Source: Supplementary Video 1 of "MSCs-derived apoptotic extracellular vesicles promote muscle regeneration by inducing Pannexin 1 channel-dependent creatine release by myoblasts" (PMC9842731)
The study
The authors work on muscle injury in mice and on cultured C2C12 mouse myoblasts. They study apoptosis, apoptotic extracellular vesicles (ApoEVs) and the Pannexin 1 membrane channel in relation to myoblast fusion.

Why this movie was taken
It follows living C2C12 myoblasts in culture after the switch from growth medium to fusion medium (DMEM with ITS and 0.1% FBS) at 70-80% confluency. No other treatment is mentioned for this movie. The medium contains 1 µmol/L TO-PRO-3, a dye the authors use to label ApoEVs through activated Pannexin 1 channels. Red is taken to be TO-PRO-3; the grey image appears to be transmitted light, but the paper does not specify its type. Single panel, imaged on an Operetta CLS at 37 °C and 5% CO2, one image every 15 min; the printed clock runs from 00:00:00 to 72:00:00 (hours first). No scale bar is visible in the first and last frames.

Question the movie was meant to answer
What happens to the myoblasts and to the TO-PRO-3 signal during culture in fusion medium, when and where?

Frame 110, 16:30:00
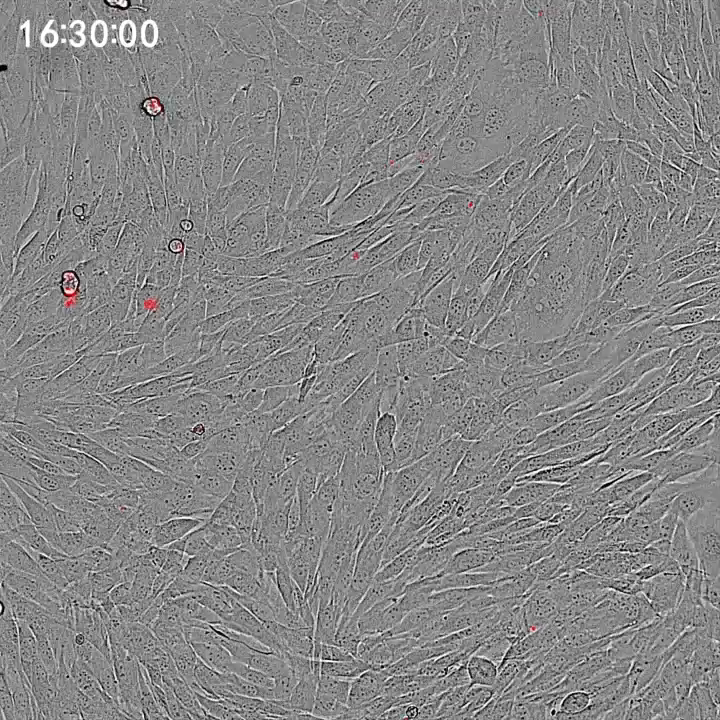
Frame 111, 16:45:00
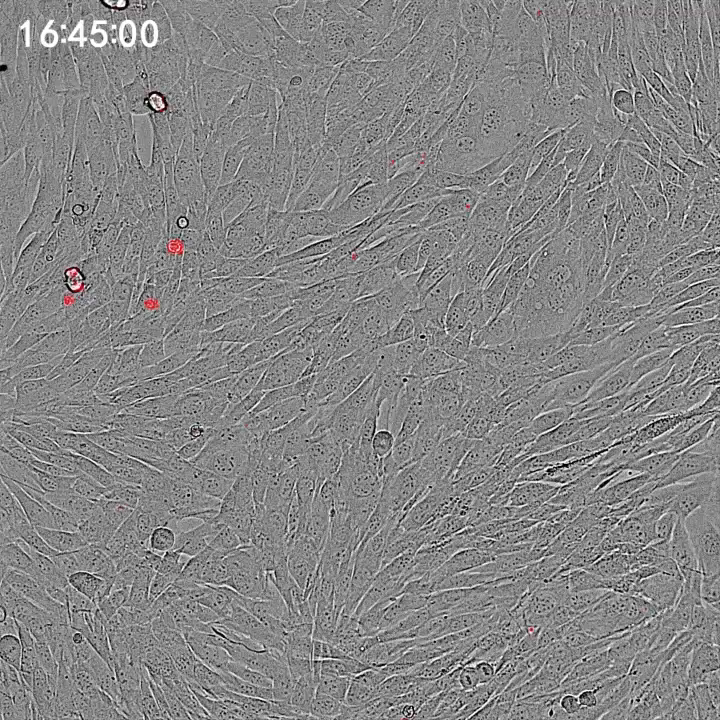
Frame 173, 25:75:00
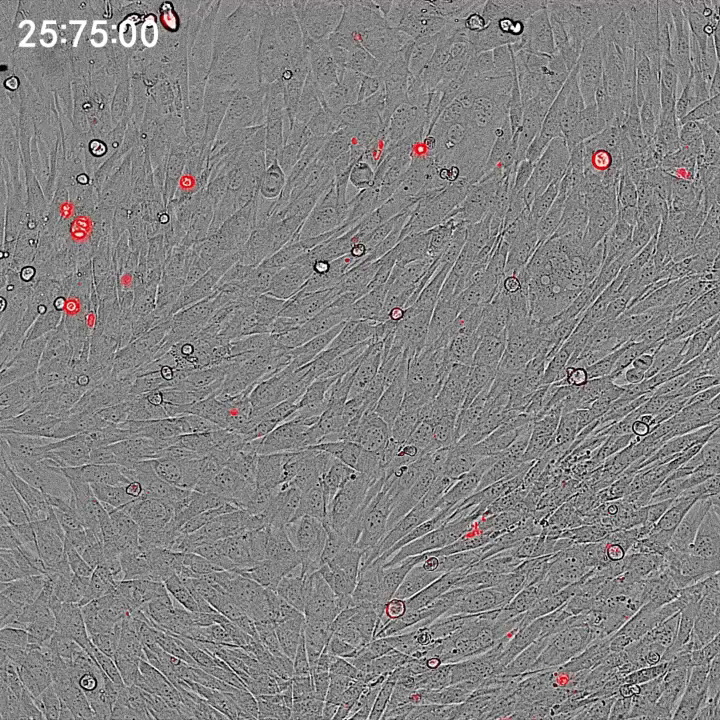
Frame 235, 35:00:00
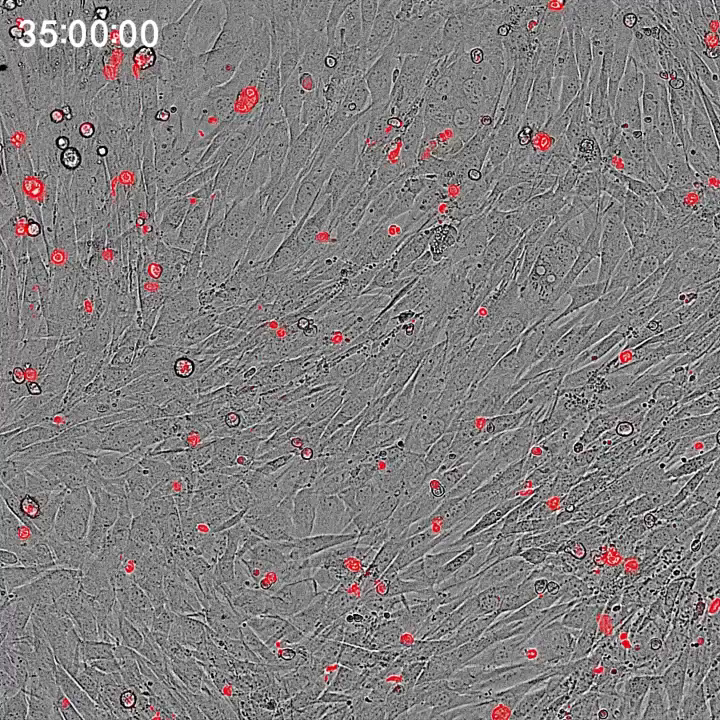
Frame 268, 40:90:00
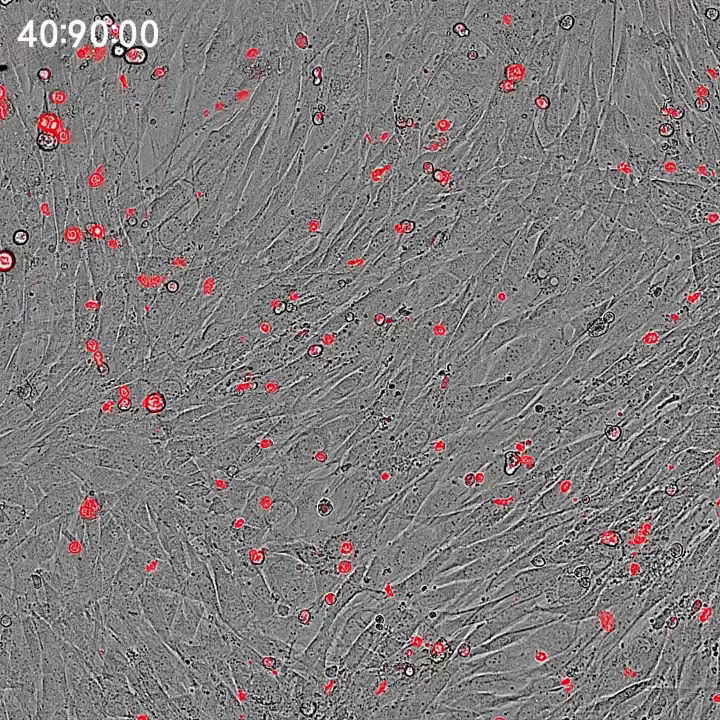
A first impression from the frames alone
A still-spread cell is ringed by a crown of small dye-free vesicles before it rounds and loads dye. Seen: at about frame 179 a cell carries a ring of small, fairly regularly spaced vesicles around its margin with almost no TO-PRO-3; by about frame 193 it is a compact dark-edged body. Similar vesicle-covered rosettes recur later, also largely dye-free. Established: active Pannexin 1 has been reported to restrain formation of apoptopodia and apoptotic cell disassembly in other cells. Inference: vesicle output may happen mainly in a window before the channel is open, so many ApoEVs would be made before the dye can mark them. Ordinary membrane blebs or beaded retraction fibres are alternatives.

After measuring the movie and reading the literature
Some dying myoblasts bleb before visible dye uptake
In four dying muscle precursor cells that could be followed, a ring of small surface beads appeared before any dye was visible, which fits the usual order of apoptosis; the movie cannot show whether the beads become free vesicles or when the Pannexin 1 channel opens.

The tests that would decide the first reader's mechanism cannot be run here: there is no raw fluorescence, membrane label, Pannexin 1 inhibitor or second movie. What follows is a sequence in a few cells.

The event is real, but two cells were joined into one. At frame 178 a flat cell (A) shows a crown of small beads absent one distinct image earlier, with displayed TO-PRO-3 of zero where a dead cell nearby reaches 199. A then breaks into lobes. The dark-edged body at frame 193 is a neighbour (B), which grows its own crown at frame 186 and contracts by frame 188.

B supports the proposed order: no dye at the crown, faint red three images later, patchy red at fifteen, red throughout at twenty-one, as its bright refractile look fades. Of ten rosettes picked by eye, seven had no strong red at first view. Four could be followed to their own dye, and in all four the crown came first; faint red followed after one to about five images. Rounding clearly preceded any red in two of the four. One, r155, never became strongly red while tracked.

I also worked backwards. Of sixteen random red onsets, two clearly and three probably followed a dye-free blebbing cell. Eleven showed none; some had drifted in or were already fragments. So this is one route to a red body, not the general rule.

The plainest reading is ordinary apoptosis. Published work describes blebbing before membrane failure and treats low TO-PRO-3 as early apoptosis and high as necrosis. Assigning B's faint and strong steps to Pannexin 1 and then rupture is inference.

That vesicles are made before the channel opens is not established. Weak dye would vanish below the black point, and bright bodies hide red. TO-PRO-3 needs nucleic acid, and nuclear material is excluded from beaded protrusions in monocytes, so dark beads need not mean a closed channel. No bead was followed to a free vesicle; B's crown is gone by about frame 198, as reabsorbed blebs would be, though it also leaves a beaded trail. The punctum count around A was not unusual for its frame.

The source paper uses the movie only for rising red signal. Figure 5 shows caspase inhibition lowers annexin V, and Figure 6 shows more cleaved Pannexin 1 in collected vesicles; neither gives timing. The use of this finding is a caution: red spots include whole dead cells, and dye-free blebs go uncounted.

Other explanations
1. Vesicle shedding in a window before PANX1 opens (first reader): about 0.1. For: crowns lack visible red; beads and small bodies lie near A and B at f186-195. Against: dye follows within 1-3 images in most followed cells; B's crown is a fringe at f188 and gone by about f198, as reabsorption would look; no bead was followed to a free vesicle; channel state was not measured.
2. Beads hold dye below threshold, or too little nucleic acid to stain even with open channels: about 0.5, compatible with the main explanation. Nuclear material is excluded from beaded protrusions in monocytes. Not separable here.
3. Beaded retraction fibres for some beads: about 0.3. B leaves a bead-dotted trail (f186-188).
4. Codec or sharpening artefact: below 0.03. Crowns last several distinct images and change with the cell; the non-specific punctum count is the one measurement against.
5. Fragments load dye later: red spots appear near A's remains at f203-211, not traced back.

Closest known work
Nearest: PMC6288192 (passages opened): apoptotic cells bleb, form protrusions, fragment; TO-PRO-3 enters by PANX1 early or after permeabilisation, and high staining marks necrosis. Same: blebbing before membrane failure. Differs: Jurkat, THP-1 and A431 cells, induced death, dye by flow cytometry.
PMC4490561 (passages opened): beaded apoptopodia of monocytes shed bodies, exclude nuclear material; PANX1 inhibition lowers TO-PRO-3 uptake and raises body formation. Differs: monocytes, no single-cell dye order.
PMC7556867 (passages opened): PANX1-knockout apoptotic cells bleb more. Differs: cells, ATP readout.
PMC5663759 (passages opened): some apoptotic bodies lack DNA.
PMC8289853 (passages opened): TO-PRO-3 enters by pannexin, so is a problematic permeabilisation marker.
PMC12401683 (passages opened): time-lapse blebbing and apoptotic-body release in macrophages.
PMC12678004 (passages opened): C2C12 apoptotic vesicles promote myogenesis; no such timing in the passages read.
Left as new: only the sequence seen in 4 spontaneously dying C2C12 cells in fusion medium.

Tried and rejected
Link from cell A to the round body: rejected by registration. Automatic rosette detection: 616 events, top ones mostly rounded bodies, so rosettes were picked by eye, not blind. Punctum count: not specific. Template tracking lost r155, B and r284; re-tracked by local contrast. Onset in r298a, r298b, r289a, r289b and r298c: not usable (red neighbours or lost tracking); A has no body to follow. A general claim that dye onset is preceded by a crown: rejected by the look-back test, 5 of 16 at most. Searches found no C2C12 bleb-versus-dye timing paper; the primary PANX1/apoptopodia paper was not returned. Cannot be run here: raw-fluorescence threshold, membrane label, PANX1 inhibition, faster imaging.

